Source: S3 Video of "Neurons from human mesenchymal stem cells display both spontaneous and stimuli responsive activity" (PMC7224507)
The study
The authors take mesenchymal stem cells from human bone marrow, either a cell line or primary cells from healthy donors, culture them in serum-free medium containing growth factors and other inducers intended to turn them into neurons, and test the identity and function of the resulting cells.

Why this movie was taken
It is part of the functional testing of the donor-derived cells after neuronal induction. Live cultured cells are loaded with the calcium dye Fluo-4 (green, brighter when calcium rises) and filmed by fast time-lapse on a spinning disk microscope, with no stimulating chemical added. It is a single-panel view of a group of cells. The clock at lower left runs from 0 to about 1 min 29 s; scale bar 20 µm. The paper gives days 5 to 18 of induction for calcium imaging in general; the exact day and the donor for this movie are not stated.

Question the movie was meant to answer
Does the calcium signal in these cells change over time without stimulation, and if so, in which cells, when, and how?

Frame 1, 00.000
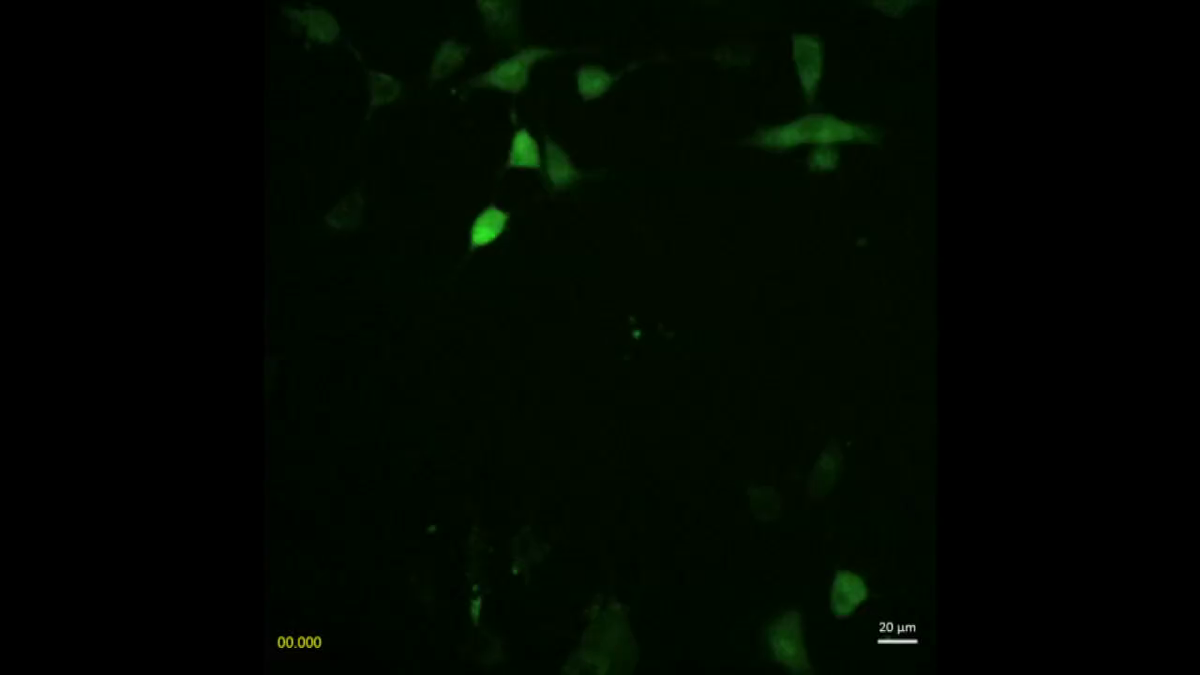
These are donor bone marrow stromal cells that have been pushed toward a neuronal fate, and the test is whether they generate calcium signals on their own. A resting cell holds cytosolic calcium near 100 nM by pumping it out of the cell and into the endoplasmic reticulum. Calcium rises when plasma membrane channels open, including the voltage-gated channels that an action potential recruits in neurons, or when IP3 or ryanodine receptors release the reticulum's store. Fluo-4 reports either source without telling them apart, and undifferentiated mesenchymal stem cells are known to show spontaneous, store-driven oscillations, so activity alone would not prove neuronal excitability. The timing and spread of any rise will matter.

At time zero the culture is sparse and mixed. Several cells have compact bodies about 15–20 µm across that taper into thin processes, some reaching toward neighbours, while one broad spindle about 70 µm long looks less neuron-like. Fluo-4 is brightest in two neighbouring compact cells, the lower one most of all, with the others ranging from moderate to barely visible. Those two may have elevated calcium, or may simply be thicker or have taken up more dye; one frame cannot decide. Only a change within the same cell will count as signalling.

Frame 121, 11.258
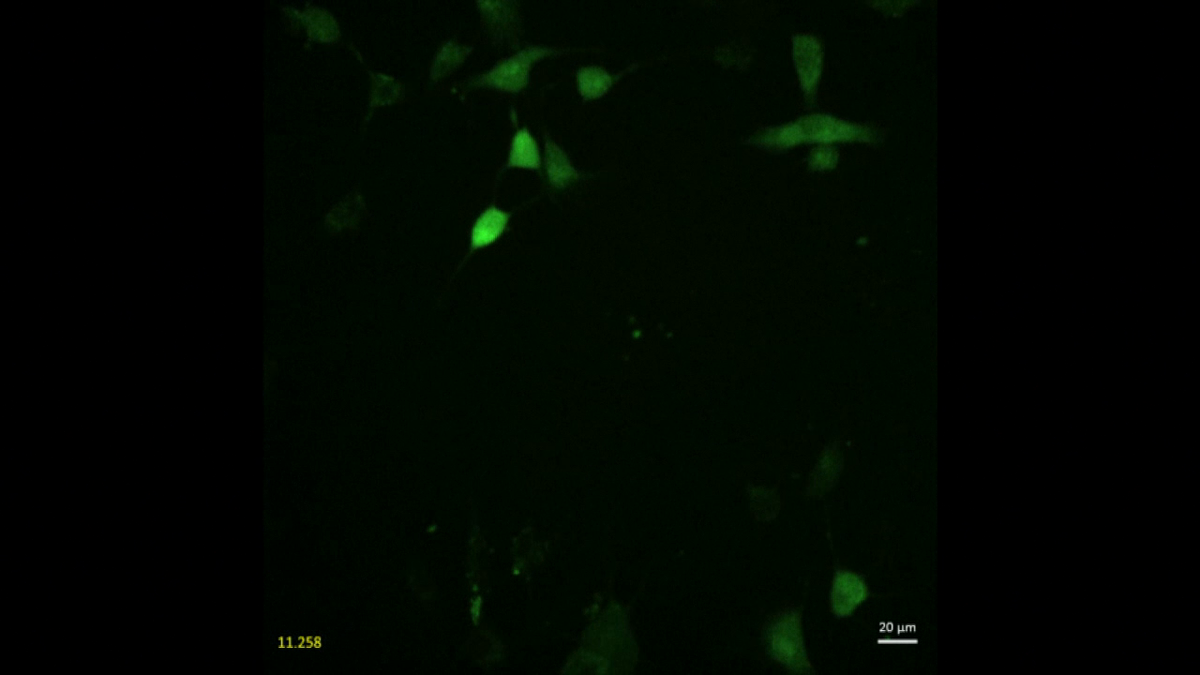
No cell fires a clear calcium transient in these first 11 seconds. Most cells keep about the same Fluo-4 level, so influx and store release are probably balanced by pumping. The brightest compact cell drifts up by only about 6% and its bright neighbour by less, which argues against their having been caught at the peak of a brief transient. Heavier dye loading, a thicker body or a steadily higher resting calcium all remain possible. The silence is weak evidence: in undifferentiated adipose mesenchymal stem cells one oscillation lasts about two minutes on average, out of step between cells (PMC5397732), and the clock advances in steps of about half a second, so a faster spike could slip between images.

The brightest cell does show its shape better, with a thin process trailing from one pole and fine strands running toward its two nearest neighbours. These are visible within two seconds, too fast for outgrowth, and were probably lost to compression in the opening frame. They suggest possible contact between the cells, but not synapses or gap junctions.

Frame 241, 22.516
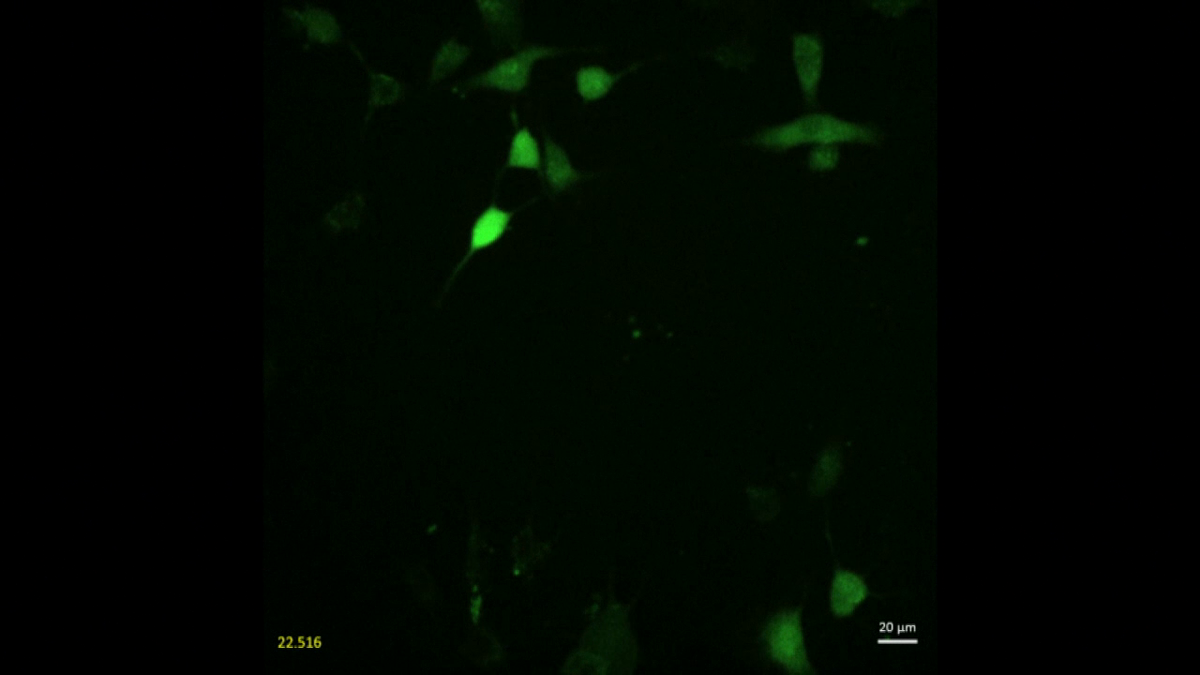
A broad cell at the lower edge makes the first spontaneous calcium rise, before any compact cell. Its Fluo-4 signal climbs from about 12 s, roughly doubles by 18.5 s, and has lost about a third of that gain by 22.5 s, so supply outpaces the pumps for some six seconds and then fails to keep up. This slow hump fits store release with some entry better than a single action potential.

The brightest compact cell, the first responder among the compact cells, follows independently. Its body creeps up from about 15 s, then climbs steeply from 20.5 s, and the trailing process lights up for roughly 35 µm by 22.5 s, too fast for outgrowth. Body and process rise within the same half-second, so their order is not resolved. A burst of action potentials opening voltage-gated channels could do this, but so could IP3-driven store release. The body nears saturation, so its rise is understated.

Its two strand-linked neighbours hold steady through this onset, although the brighter one had crept up by under a tenth between 11 and 15 s. A dim oval cell near the lower edge and a rounded compact cell are just starting to brighten.

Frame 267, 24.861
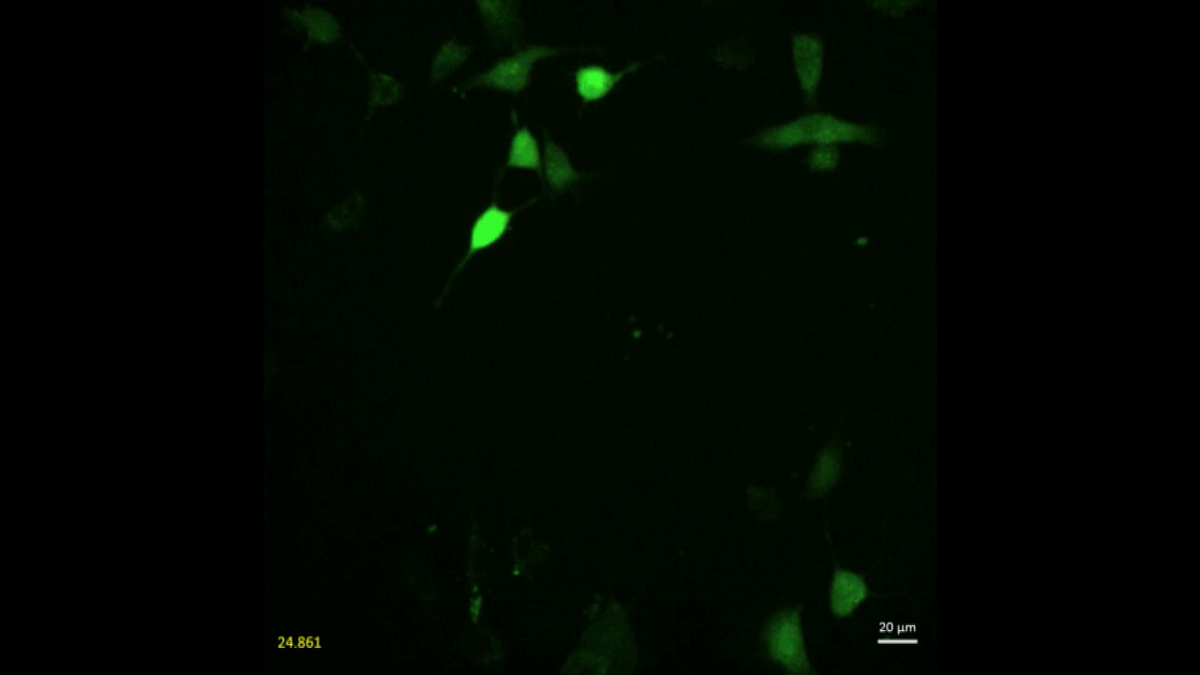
Two more cells now raise their calcium: a second compact cell, the rounded one about 90 µm from the first responder, and the dim oval cell near the lower edge. The rounded cell has a slow foot from about 21 s, then its Fluo-4 signal climbs steeply from 23.3 s in the body and the base of its process, and is more than double its opening level at 24.9 s. A foot followed by a ramp of about two seconds fits regenerative store release, or a burst of action potentials whose calcium entry adds up; a single action potential would normally raise calcium much faster. The oval cell climbs more gradually over the same seconds.

The first responder climbs further and saturates, its process and connecting strands still lit, so entry or release is keeping pace with clearance. The broad lower-edge cell goes on recovering.

The three onsets fall within about two seconds, yet the oval cell lies some 200 µm from the first responder, too far for a diffusing messenger such as ATP to travel that quickly, and the first cell's strand-linked neighbours remain steady. Independent activity that happens to coincide is probably simplest.

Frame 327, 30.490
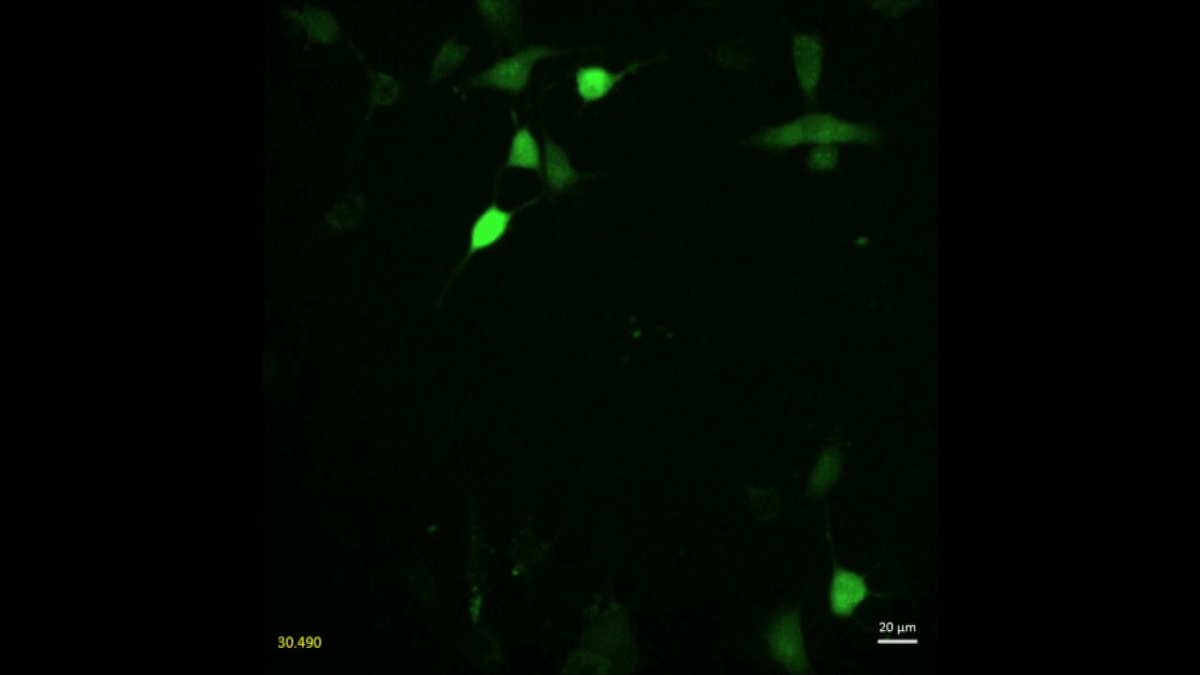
A third compact cell, beside the broad lower-edge cell, now raises its calcium, more slowly than the second. Its Fluo-4 signal edges up from about 24.5 s, is halfway by 28 s and still climbing slightly at 30.5 s. Its fine processes light up with the body, including one of about 35 µm toward the dim oval cell. Such a gradual rise fits store release with sustained entry better than a single action potential, though repetitive firing could also add up this way.

The oval cell at the end of that process is active too: its signal peaks near 28 s at about twice its resting level and starts to fall. It reached its half-rise about four seconds before the third responder, so any coupling between them would have to run from oval cell to compact cell; the movie does not show whether they are coupled.

The broad lower-edge cell meanwhile dims back to about its opening level, so its rise was a slow transient. Opposite changes in these neighbours argue against a focus or lamp effect. The second responder's body peaks near 26 s and eases back slightly, its process now visible farther out. The first responder stays saturated.

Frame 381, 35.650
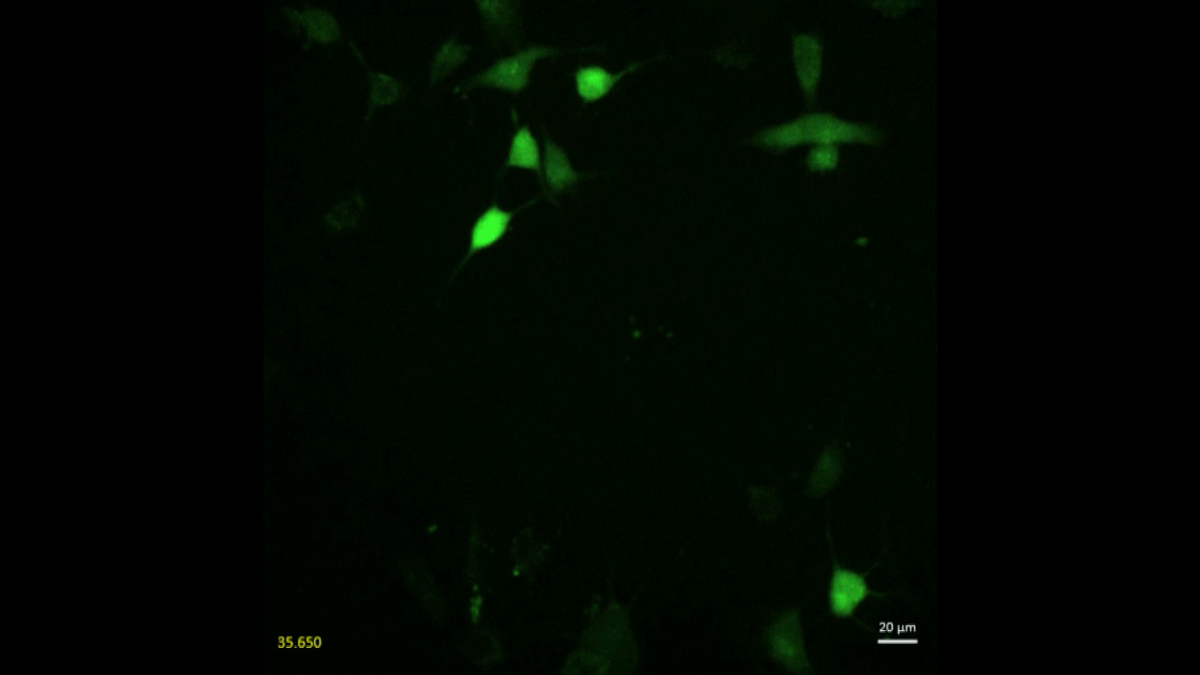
The first responder starts to recover: calcium clearance now outpaces entry and release. Its Fluo-4 signal stays saturated until about 32 s, then eases, so shading returns within the body by 35.7 s; its trailing process had already been fading for several seconds. The thin process probably clears faster because it has more membrane, and so more pumps, per unit volume. A decay that begins some ten seconds after onset fits prolonged release or entry, or sustained firing, rather than one action potential. The second responder and the oval cell also decline, while the third peaks at about 33 s and holds.

A small rounded cell pressed against the broad spindle makes a new rise, from about 31 s to a peak near 35.7 s, roughly 60% above rest. The spindle itself has been brightening slowly since about 30 s, most in its centre. The spindle starts no later than the small cell and rises far more gradually, so this could be two independent signals or slow exchange across their contact; the small cell is not simply triggering it.

The first responder's two neighbours creep up only slightly, and the triangular cell on the far side of the group is just beginning to brighten.

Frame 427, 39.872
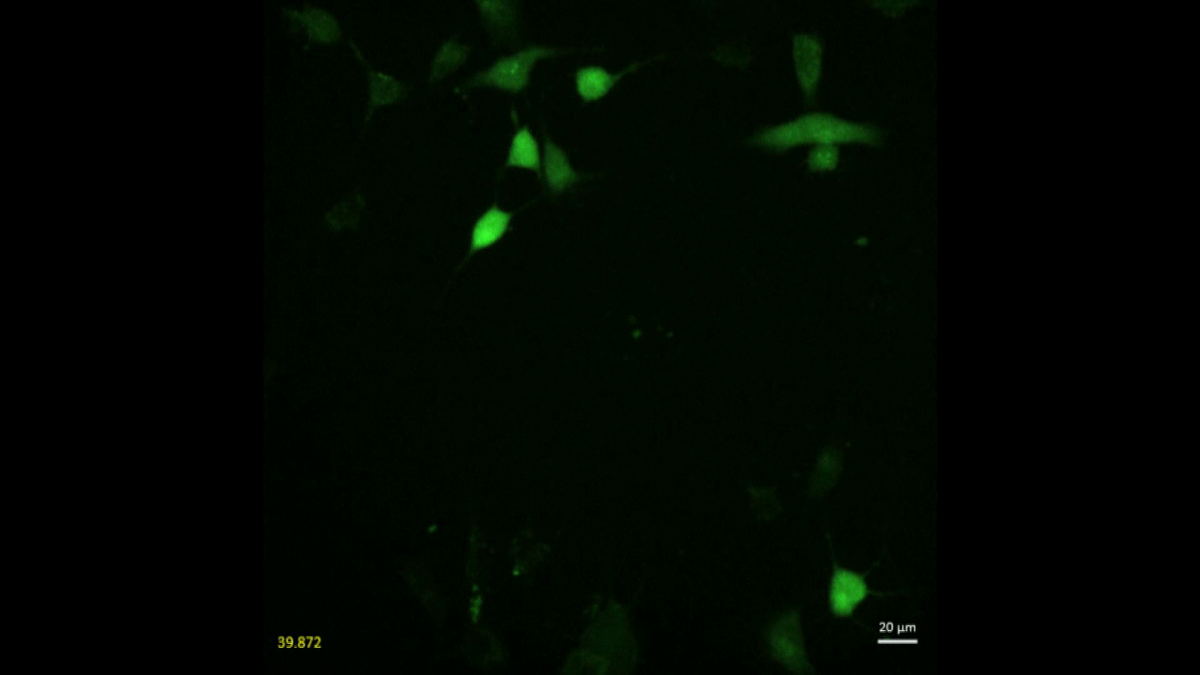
Recovery dominates in the compact responders, but the broad spindle and the triangular cell are still raising their calcium. The first responder's Fluo-4 signal falls steadily, with shading returning to its body and its process and connecting strands fading. The second responder also keeps dimming without a new spike, and the third stays close to its plateau, consistent with its later start. The spindle's centre meanwhile gains about a fifth and the triangular cell brightens gently. Opposite trends across the group rule out a lamp or focus change; slow bleaching does occur, as static specks and silent cells fade throughout, but it is far too slow to explain these declines.

Fluo-4 releases calcium in well under a second, so a decline over many seconds reflects the cells' own handling. Pumps returning calcium to the reticulum and out of the cell are probably working against some remaining release or entry, perhaps with mitochondria slowly giving back calcium they took up. This fits a prolonged store-driven transient better than brief isolated spikes, though waning repetitive firing remains possible.

The small cell against the spindle stops rising and eases only slightly, so most of its calcium rise persists.

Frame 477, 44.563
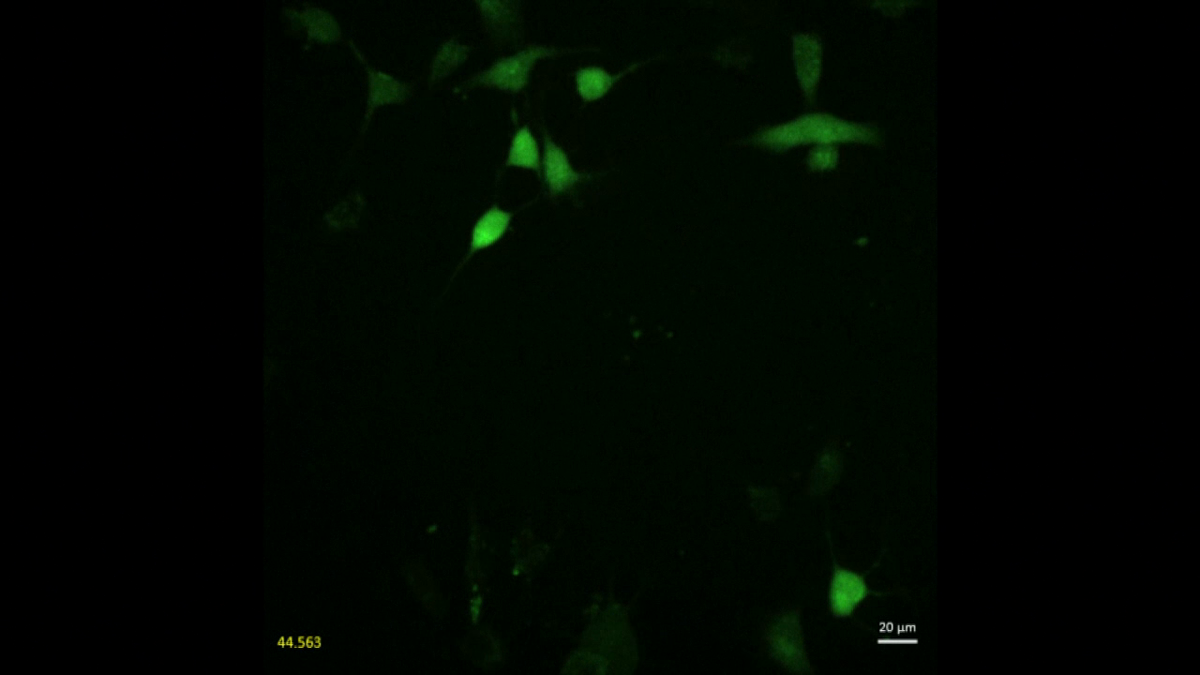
Three cells are active together now: one of the first responder's two strand-linked neighbours, the triangular cell and the broad spindle. The neighbour, previously the dimmer of the two, creeps up until about 43 s and then climbs steeply, still rising at 44.6 s, through its body and into its processes. A slow foot followed by a steep phase suits store release that becomes regenerative, with entry, better than one action potential.

The delay is about 20 s after the first responder's onset, far too long for direct synaptic transmission. Slow passage of IP3 through gap junctions or a released messenger such as ATP remains possible, although the other linked neighbour shows no matching rise, so independent timing is at least as likely.

The triangular cell gains roughly three-quarters over rest, and its dark centre, probably the nucleus, fills to match the surrounding cytoplasm. The spindle reaches a plateau over 40% above rest in its centre, so a broad, less neuron-like shape does not mean a silent cell.

The second responder keeps recovering and the third begins to decline. The first responder's trailing process brightens again for about a second near 44 s, perhaps a local calcium entry or release, without a matching jump in the body.

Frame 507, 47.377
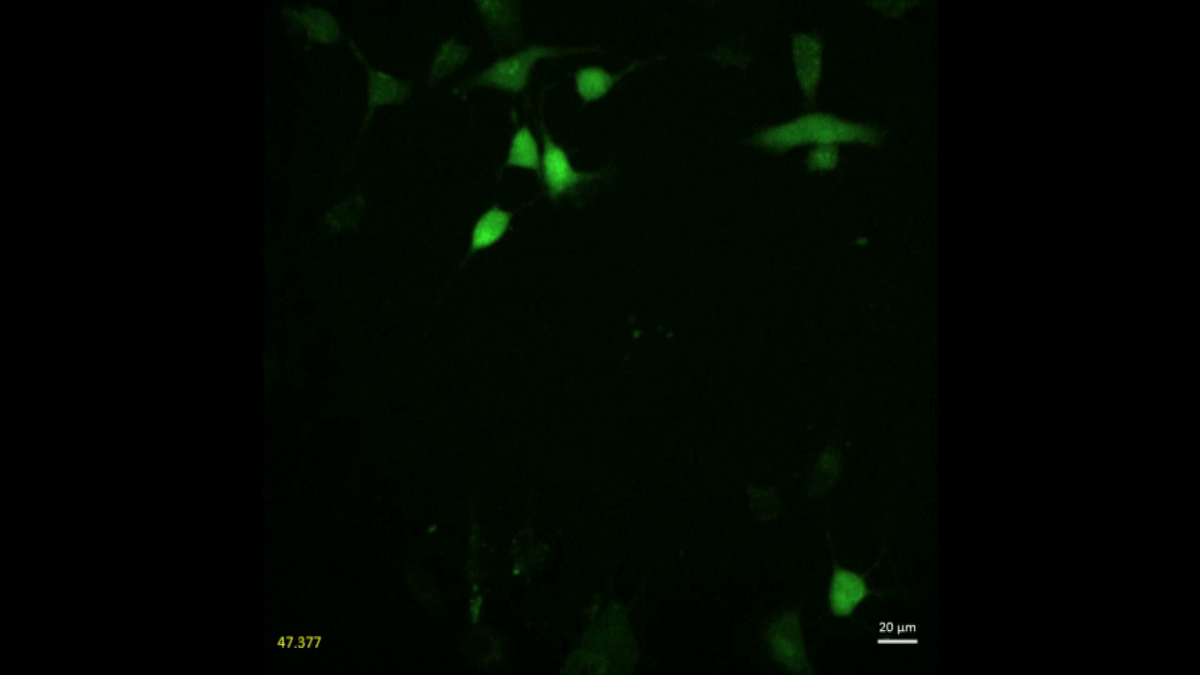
The strand-linked neighbour makes the steepest part of its calcium rise, so supply still exceeds clearance more than six seconds after onset. Its Fluo-4 signal climbs fastest between about 44.5 and 46.5 s, then flattens as its body reaches the first responder's brightness. The process running up between the cells and the one pointing away from the first responder also brighten. The rise is strongest in the thick middle of the body, where dye in the nucleus may contribute, so this does not locate the source. Store release plus entry could give this slow foot and steep finish, although fused responses to repetitive firing would look similar.

The other linked neighbour, lying right beside the rising cell, stays flat, so neither proximity nor a strand is enough to recruit a cell.

The triangular cell holds its peak, with its centre still as bright as its rim, and the spindle has only begun to ease. Both are sustained rises rather than brief flickers. The first responder's body eases and its trailing process fades again, so the reappearance near 44 s was a brief local event. The third responder keeps declining.

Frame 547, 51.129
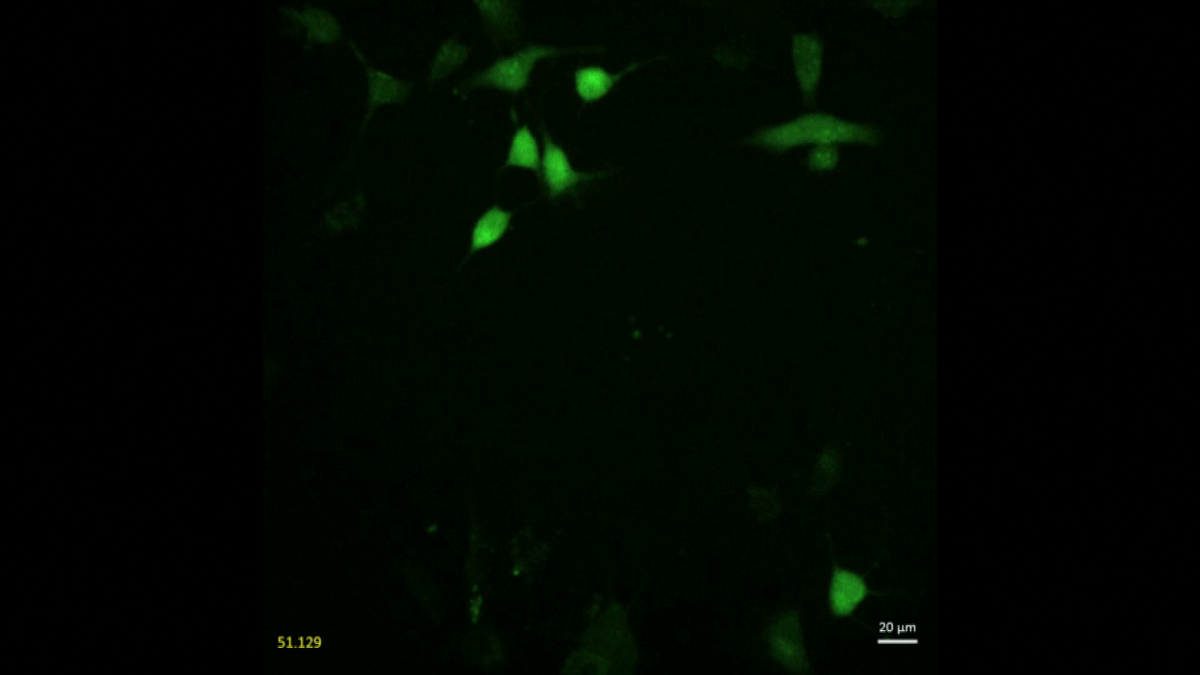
The second responder, the rounded compact cell, starts a second calcium rise, the first clear repeat by a single cell in this movie. Its Fluo-4 signal turns up at about 48 s, is halfway by 49.5 s and stays high at 51.1 s, with the base of its process brighter too. This comes roughly 26 s after its first, from a level still well above rest. Refilled stores and IP3 receptors released from calcium inhibition could explain that, as could a renewed burst of firing. Two events do not establish a regular rhythm, and store-driven oscillations in undifferentiated mesenchymal stem cells also repeat (PMC5397732).

The large branched cell next to it, about 40 µm away, begins its own clear rise within half a second of this repeat, and is still climbing. That could be coupling between the two or a coincidence; it had not joined the second responder's first, larger rise, which favours coincidence.

The strand-linked neighbour peaks at about 48 s and then falls, so clearance now exceeds supply there. The spindle and the small cell against it are recovering. The first responder's trailing process fades toward the base, and the other linked neighbour changes only slightly.

